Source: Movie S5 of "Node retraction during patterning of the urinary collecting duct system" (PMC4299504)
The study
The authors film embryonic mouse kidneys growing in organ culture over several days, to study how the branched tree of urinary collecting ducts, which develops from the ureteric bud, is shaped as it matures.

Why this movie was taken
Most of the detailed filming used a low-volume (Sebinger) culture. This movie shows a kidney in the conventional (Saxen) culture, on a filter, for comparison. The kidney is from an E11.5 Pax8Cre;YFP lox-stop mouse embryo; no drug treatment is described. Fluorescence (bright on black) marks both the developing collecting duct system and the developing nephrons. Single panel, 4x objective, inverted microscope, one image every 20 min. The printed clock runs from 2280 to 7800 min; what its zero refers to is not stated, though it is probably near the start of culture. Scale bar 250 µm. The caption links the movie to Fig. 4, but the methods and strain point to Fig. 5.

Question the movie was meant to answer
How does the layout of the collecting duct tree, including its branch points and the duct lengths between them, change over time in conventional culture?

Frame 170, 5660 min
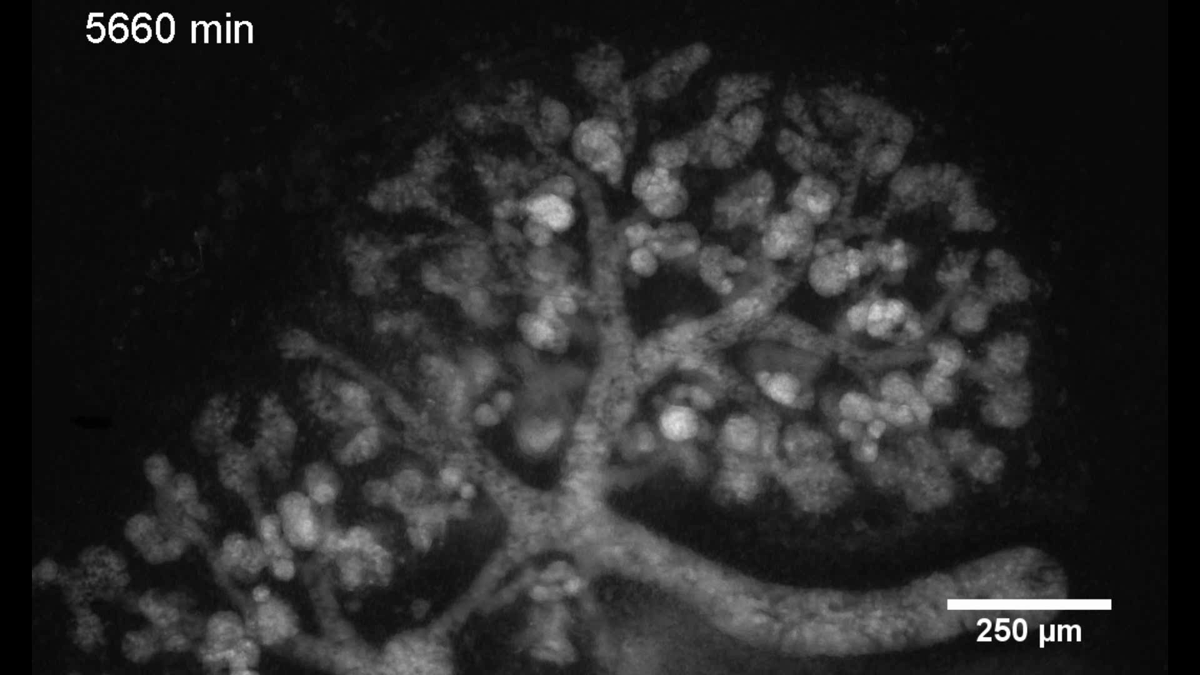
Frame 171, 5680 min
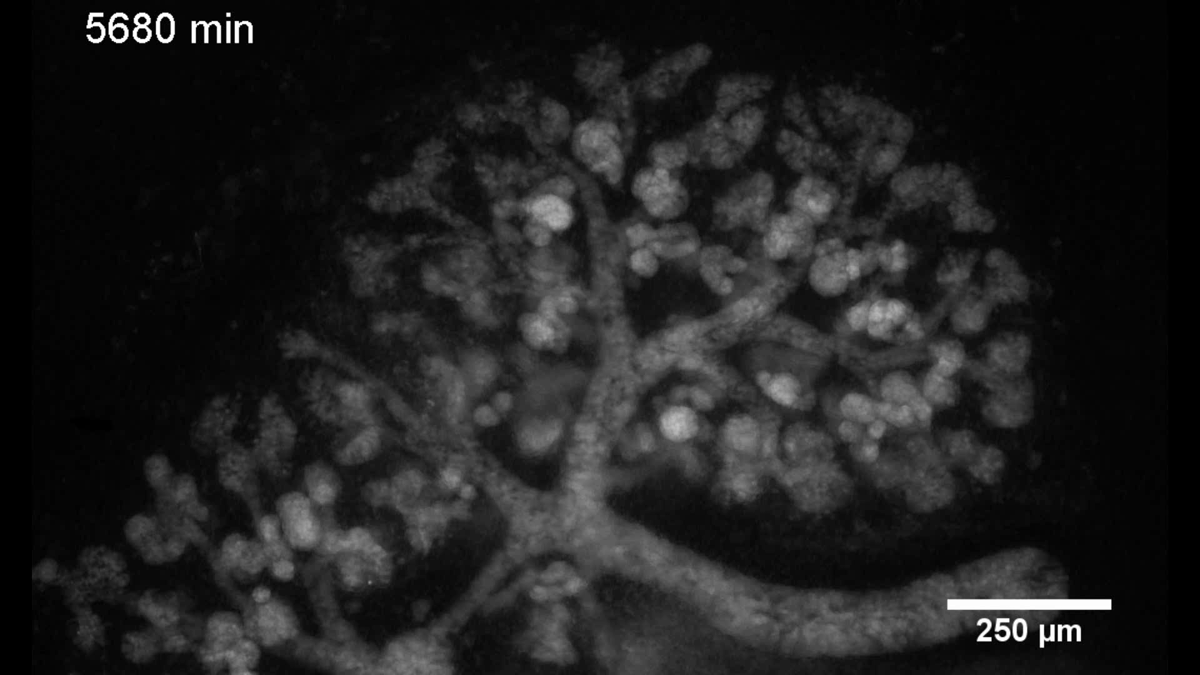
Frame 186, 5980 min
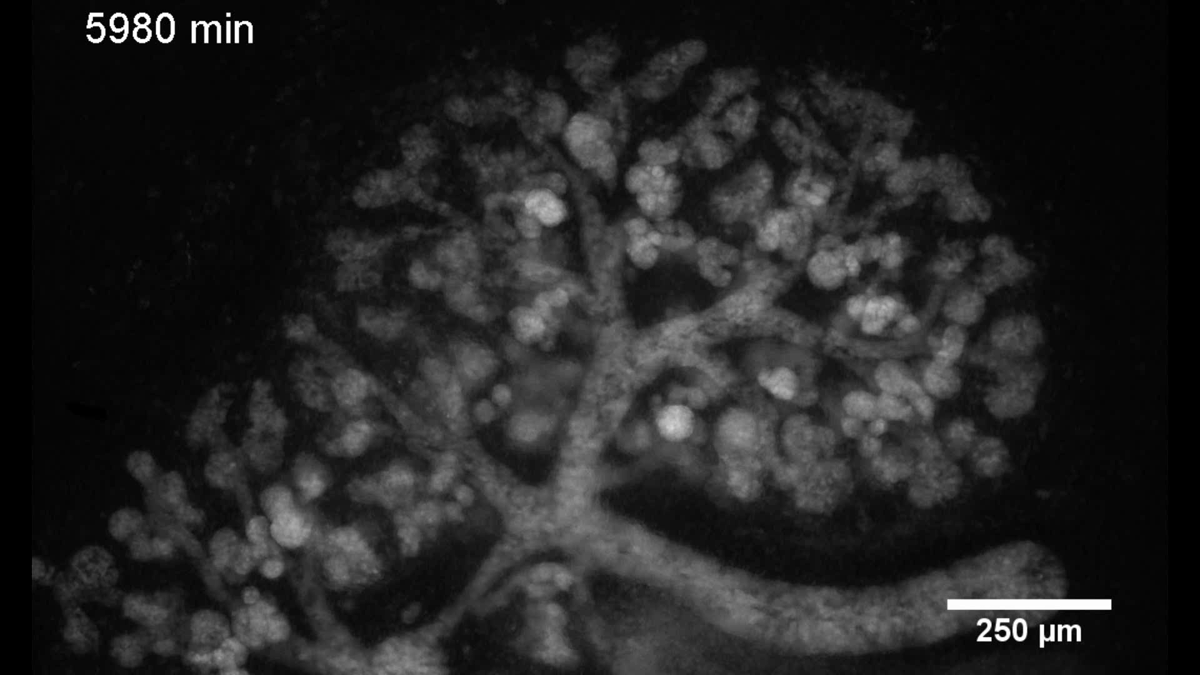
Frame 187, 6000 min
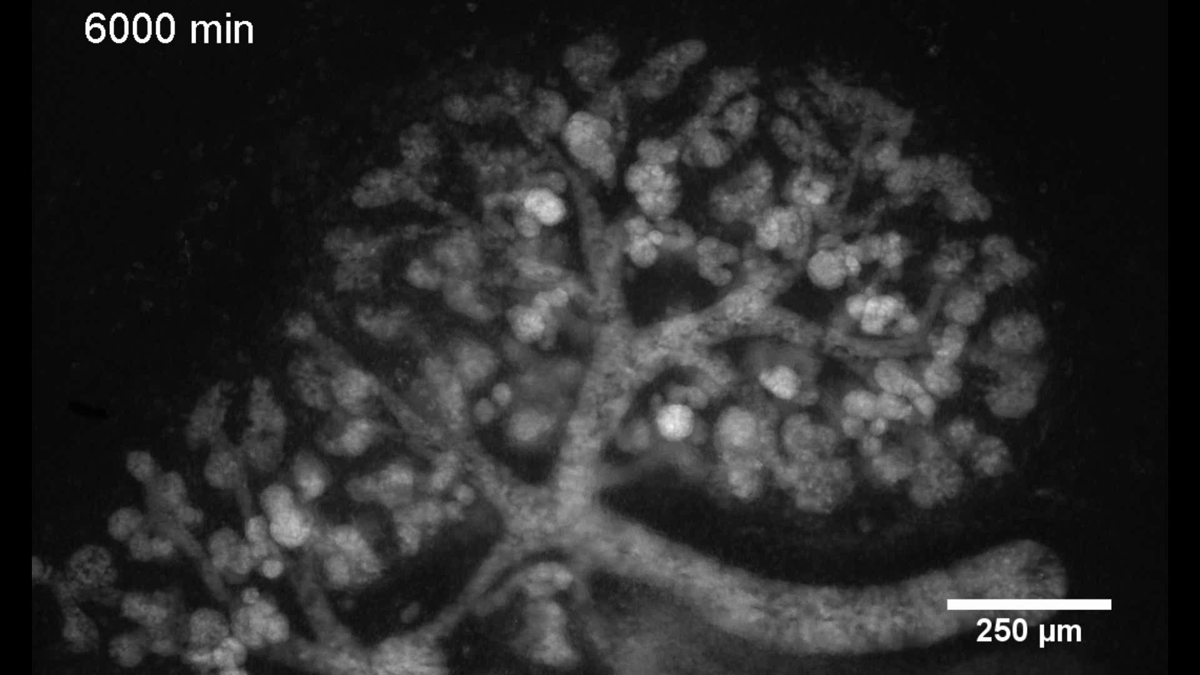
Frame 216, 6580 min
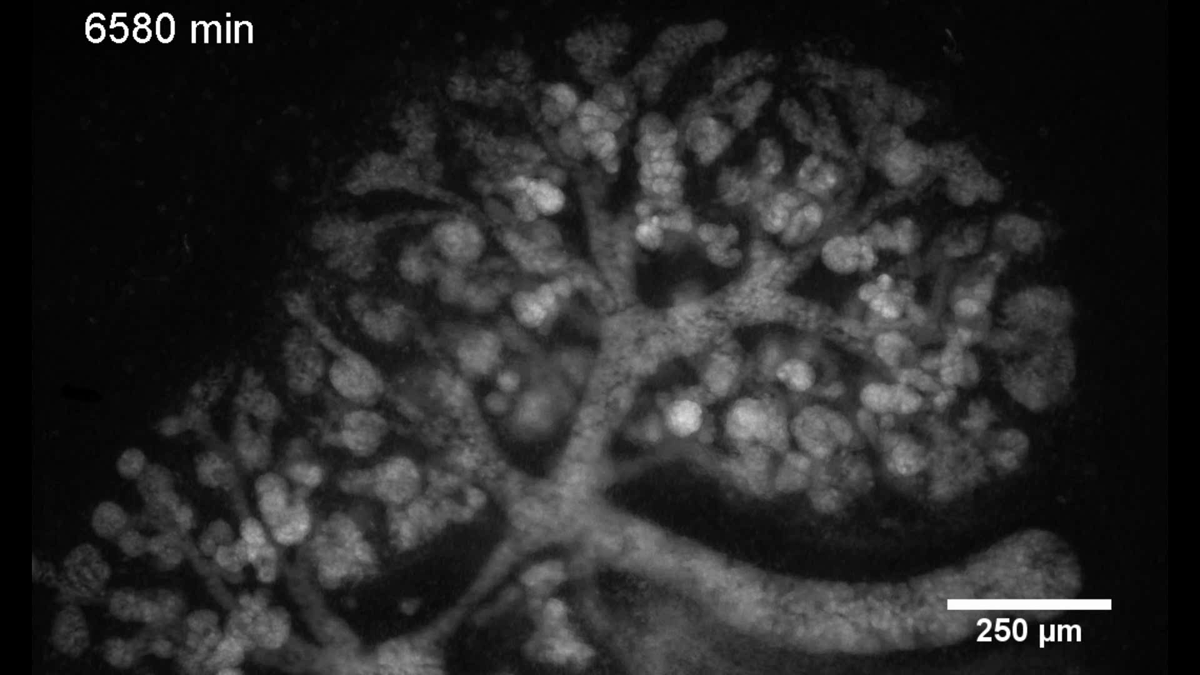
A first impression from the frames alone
Neighbouring inner ducts remodel in opposite directions: short segments are absorbed while the lower trunk between them lengthens. Seen: several older forks move toward the ends of their parent ducts after about 5660 min, turning Y shapes into Vs, and daughter ducts of one become a nearly parallel bundle. Over the same period the lower trunk lengthens by roughly a third (earlier note estimates). Uniform growth or shrinkage cannot give both signs in adjacent ducts. Inference: forks may move by local zippering or by cells passing from the shared stalk into daughters, while the trunk undergoes convergent extension or is pulled. Overlap and tilt limit the precision of individual lengths, but several separate forks agree.

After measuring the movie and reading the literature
Kidney duct trunk lengthens; its forks move outward
In one cultured mouse kidney the lowest part of the main urine-collecting duct lengthens while a neighbouring duct segment shortens, which the source paper already plots; re-measurement adds that two forks above this trunk moved away from the ureter, not towards it, and that shortening just above the trunk is uncertain.

Limits first. This is one kidney in one optical plane without cell outlines, and no independent Saxen movie is available. Cell rearrangement, pulling and cleft zippering cannot be tested here.

The lower trunk lengthens, and this holds by two methods. Duct texture between the ureter junction and the first fork spreads from 236 to 299 um between frames 170 and 277. Cleft-to-cleft distance rises from about 250 to about 360 um at three of three thresholds. The tracker follows nephron bodies and recovers a synthetic stretch, and a kymograph shows streaks diverging inside the trunk. The surrounding nephrons spread only 6-11%. The change is gradual and no splice or focus step explains it. Clefts gain more than texture, so part of the trunk's gain is stretch and part is movement or reshaping of the fork itself.

The shortening neighbours are less secure. By texture, the left segment falls to about 0.71 and the side duct to about 0.88. The left change began long before frame 170 and lies among overlapping ducts. The upper trunk shortens to about 0.72 by texture, but to only 0.87-0.97 by automatic clefts, and it lengthens by hand-picked clefts. The finding's opposite signs therefore stand for the trunk against the left side, with the upper segment disputed.

The source paper already has the finding. Its Fig. 5 measures this kidney: line 3 lengthens while lines 2, 4, 5 and 6 shorten, and the text argues that remodelling is fork by fork. The Y-to-V change is its central result. It also discusses tension, convergent extension and oriented division.

One qualification remains. The paper says these nodes moved centripetally. Relative to the ureter junction, the next fork up the trunk moved outward by about 75-82 um at three of three thresholds, and the side-duct fork moved outward by about 12% (texture only). The left fork region moved inward. So two of three tested forks moved out. The paper's own curves agree for the trunk path: lines 3 plus 5 grow from about 357 to 408 um. A shortening internode need not mean that its outer fork came inward; its inner fork may have moved further out. That matching of forks to the authors' lines is by position.

In the Sebinger kidney, the authors' seven plotted internodes all end shorter, and the link between its hubs was not plotted. Sparse membrane labelling in 3D with fixed stromal marks, in several kidneys, would decide it.

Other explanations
1. Tilt or overlap: about 0.05 for the trunk. A 1.27 gain needs about 38 degrees of starting tilt, about 185 um of depth (inference). About 0.25 for the left segment, where ducts overlap. Test needed: 3D imaging; cannot be run.
2. Zippering or fork slippage: as sole cause of trunk lengthening, about 0.15; as a contributor, about 0.6, since clefts moved further than texture. Earlier, frames 90-170, texture also slid relative to the fork (lower-trunk material 0.80). Test needed: membrane-labelled cells near the fork; cannot be run.
3. Uniform tissue expansion: explains about 6-11% of the lengthening but no shortening; rejected as the whole cause.
4. Drift, splice or refocus: rejected for the trend.
5. Convergent extension, pulling from outside or oriented growth: not distinguishable. Slight narrowing fits the first two, but width data are noisy.

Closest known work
PMC4299504 (opened; the source) is the nearest: same kidney, segments, signs and timing. Left as new: texture evidence of stretch within the trunk, and outward movement of two forks relative to the ureter junction.
PMC12710801 (passages opened; preprint): rosette intercalation accompanies elongation and narrowing of early ureteric bud trunks; earlier stage, no fork displacement in the passages read.
PMC3219680 (passages opened): Cer1 overexpression alters pelvis-to-first-branch distance in fixed E15.5 kidneys; no fork time-lapse.
PMC6115188 (passages opened): branching with nephrons attached; no fork retraction in the passages found.
PMC4251826 (search result only): convergent extension in fly renal tubules.

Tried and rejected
Rejected as whole explanations: drift, splice or refocus near frame 177, uniform expansion. Tried and not supported: shortening between the two trunk forks measured by clefts, so the shared-fork account of it was withdrawn. Discarded: forward-backward flow error (uninformative by construction), width at middle and upper levels (unstable), and flow for frames 90-170 as anything beyond a lead. Seven searches found no other report of moving kidney duct forks; such a limited search is weak evidence of absence.

